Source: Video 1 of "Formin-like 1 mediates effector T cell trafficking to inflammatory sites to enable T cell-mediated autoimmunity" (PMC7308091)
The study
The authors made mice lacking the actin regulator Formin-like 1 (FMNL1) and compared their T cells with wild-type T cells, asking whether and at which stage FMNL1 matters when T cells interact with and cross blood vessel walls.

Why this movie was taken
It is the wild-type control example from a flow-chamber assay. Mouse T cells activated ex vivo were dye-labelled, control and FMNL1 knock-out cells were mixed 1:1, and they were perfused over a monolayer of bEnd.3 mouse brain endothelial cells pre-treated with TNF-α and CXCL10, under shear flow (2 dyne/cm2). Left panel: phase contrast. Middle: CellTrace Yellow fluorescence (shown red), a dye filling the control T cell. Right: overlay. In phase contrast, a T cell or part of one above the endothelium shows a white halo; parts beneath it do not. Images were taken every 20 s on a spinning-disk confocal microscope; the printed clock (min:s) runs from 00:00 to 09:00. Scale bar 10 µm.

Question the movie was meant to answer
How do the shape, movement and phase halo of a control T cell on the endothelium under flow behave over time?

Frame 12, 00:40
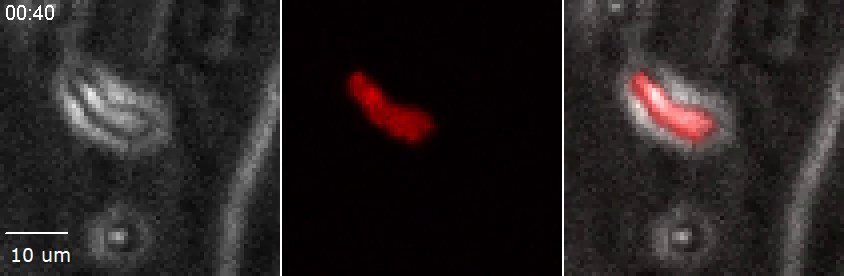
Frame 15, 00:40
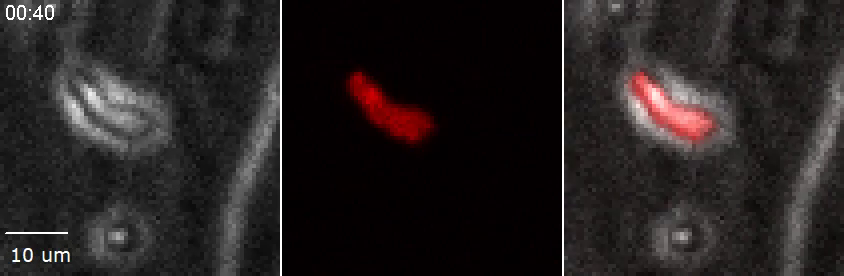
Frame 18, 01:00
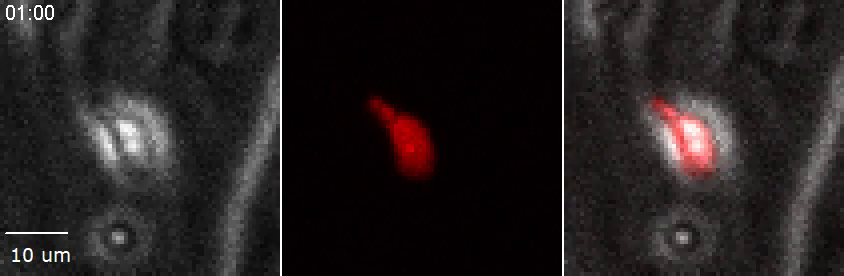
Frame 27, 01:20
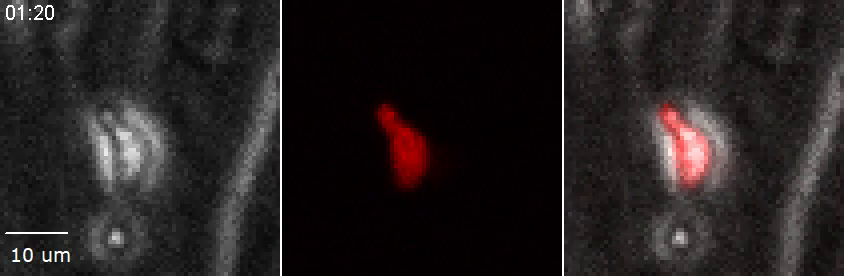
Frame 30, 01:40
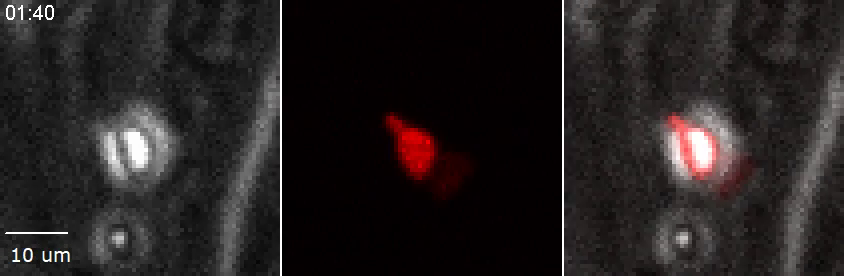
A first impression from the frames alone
Extension peaks recur about every 80-100 s, before, during and after crossing. The cell is most extended near 00:40 (slender body), 02:00 (first lobe), 03:20-03:40 (second lobe), 05:00-05:20 (invading arm), 06:20-06:40 (spindle) and 08:00-08:20 (narrow tip). It is compact or retracted between most of these peaks (02:40, 04:00, 07:00-07:40, 09:00). The notes treat luminal probing and sub-endothelial stretching as separate behaviours. The similar spacing raises the guess that one intrinsic protrusion-contraction cycle continues throughout, and that crossing happens when one cycle meets a permissive opening and is not reset. Six peaks in one cell sampled every 20 s is thin evidence. The lateral fringe at 07:00-07:20 falls off the beat.

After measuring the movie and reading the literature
T cell reaches repeatedly, without a proven rhythm
This one T cell extends and pulls back several times before and after crossing the vessel-wall layer, but the roughly 80-100 s spacing is what irregular shape changes filmed every 20 s would often give by chance, and the only other cell filmed this way keeps no steady beat.

Does one internal beat drive this T cell's reaching on, through and under the endothelium? It is not shown. The decisive test, many cells imaged every 2-5 s with actin and myosin labels, cannot be run on one control and one knock-out cell; the tests that can be run do not favour a clock.

The reaching itself is real. Over 28 independent time points, 5 of the 6 proposed extension peaks appear in cell length: 00:40, 02:00, 03:20, 06:40 and 08:20. At 05:00-05:20 the cell instead lengthens as it invades and stays long until 06:40, so length intervals are 80, 80, 200 and 100 s. Only the reach of the farthest tip keeps the beat (60, 80, 100, 100, 100 s), whatever peak threshold is used.

Similar spacing is weak evidence. Noise with short memory, sampled every 20 s, peaks on average every 83-103 s, and 61-73% of such traces fall between 70 and 110 s. Autocorrelation is near zero in four of five measures; reach gives p=0.039, or 0.12 after allowing for five. The test finds a simulated 90 s oscillator every time at up to 15% jitter and 73% of the time at 30%, so a loose rhythm survives.

The FMNL1-deficient cell also extends and withdraws lobes, at first every 100-120 s, then irregularly, and almost stops after 22:40. Two early-window tests favour regularity (p=0.017 and 0.032), but both are uncorrected and the windows were chosen after looking. Over the whole trace nothing remains. Videos 3 and 4 cannot test this.

The lobes at 02:00 and 03:20-03:40 are probably under the layer already. At full extent, 2 of 2 are dim and as free of halo as the successful arm, the paper's sign of attempted crossing. Against this, short lobes read brighter than the surroundings because the body's own halo overlaps them, and a stub of 13-15 um2 persists between peaks. So one insertion that waxes and wanes is as possible as two withdrawn attempts, and a flat lamella on top is not excluded. Figure 4A starts at 04:00 and omits these lobes; how the authors timed this cell is unknown.

Withdrawn sub-endothelial pseudopods are published, in 11 of 40 T cells (PMC5810271), and random pseudopod starts are documented in other amoeboid cells (PMC7725310). Irregular search is sufficient. What stops or retracts each extension was not tested.

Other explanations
(a) One intrinsic cycle through crossing: about 8%. For: reach intervals 60-100 s (p=0.039 uncorrected); KO early intervals 100-120 s; KO aspect-ratio interval regularity p=0.017 in the 10:40-22:40 window and KO length autocorrelation p=0.032 in 10:40-19:00, both windows chosen after looking and uncorrected. Against: family-wise p=0.12 in the control; length misses the 05:00 beat; later KO trace irregular. Jitter of about 30% or more is not excluded.
(b) Different processes in turn (crawling, insertion with partial withdrawal, under-layer crawling) with similar timescales: a version of the main explanation that one cell cannot separate from it.
(c) External pacing by pump or endothelium: about 5%, not tested.
(d) Focus or display artefact: about 3%; bead focus uncorrelated, and lobes change position and direction.
The remaining few per cent is unassigned.

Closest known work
Nearest: PMC5810271 (opened): T cells pushed pseudopods beneath endothelium and withdrew them in 11 of 40 cases on meeting endothelial focal adhesions. Same: withdrawn sub-endothelial attempts. Differs: interference reflection microscopy; no rhythm in the passages read. Left as new: only the unproven beat.
PMC3777879 (opened): same flow assay; myosin-IIA KO T cells insert projections, fail to complete and carry multiple protrusions; no timing seen in the passages read.
PMC7725310 (opened): first-pseudopod starts are random first-order events in Dictyostelium and neutrophils; seconds timescale, not T cells on endothelium.
PMC9395190 (opened): autocorrelated contraction-extension cycles of about 5-11 min in other cells in 3D matrix.
PMC7380942 (abstract only): Rac1/Rho oscillations driving protrusion and retraction.

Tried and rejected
Shuffle test: no excess at 80-100 s (p 0.10-0.69). Pre/post split: only 15 and 13 points; lag-80 to 100 s values mixed (area +0.19/+0.16 before, -0.33/-0.20 after; reach +0.25/+0.03 before, +0.04/+0.40 after), so neither shared nor different periods can be claimed. KO windows: autocorrelation below 0.05 in 1 of 5 measures (10:40-19:00) and 0 of 5 (10:40-22:40), interval regularity below 0.05 in 0 of 5 and 1 of 5. Joint linear fit: slow mode near 5 min, none near 90 s. First Video 2 pass used the wrong channel, discarded. A first halo measure failed on array size, was redone and refined by equal-distance sectors. That halo test can return 'bright': the KO lobe at 15:00 reads 82 vs median 52, though this round body may be a bleb or another cell. The KO lobe at 13:00 could not be scored because the body mask took in part of it.

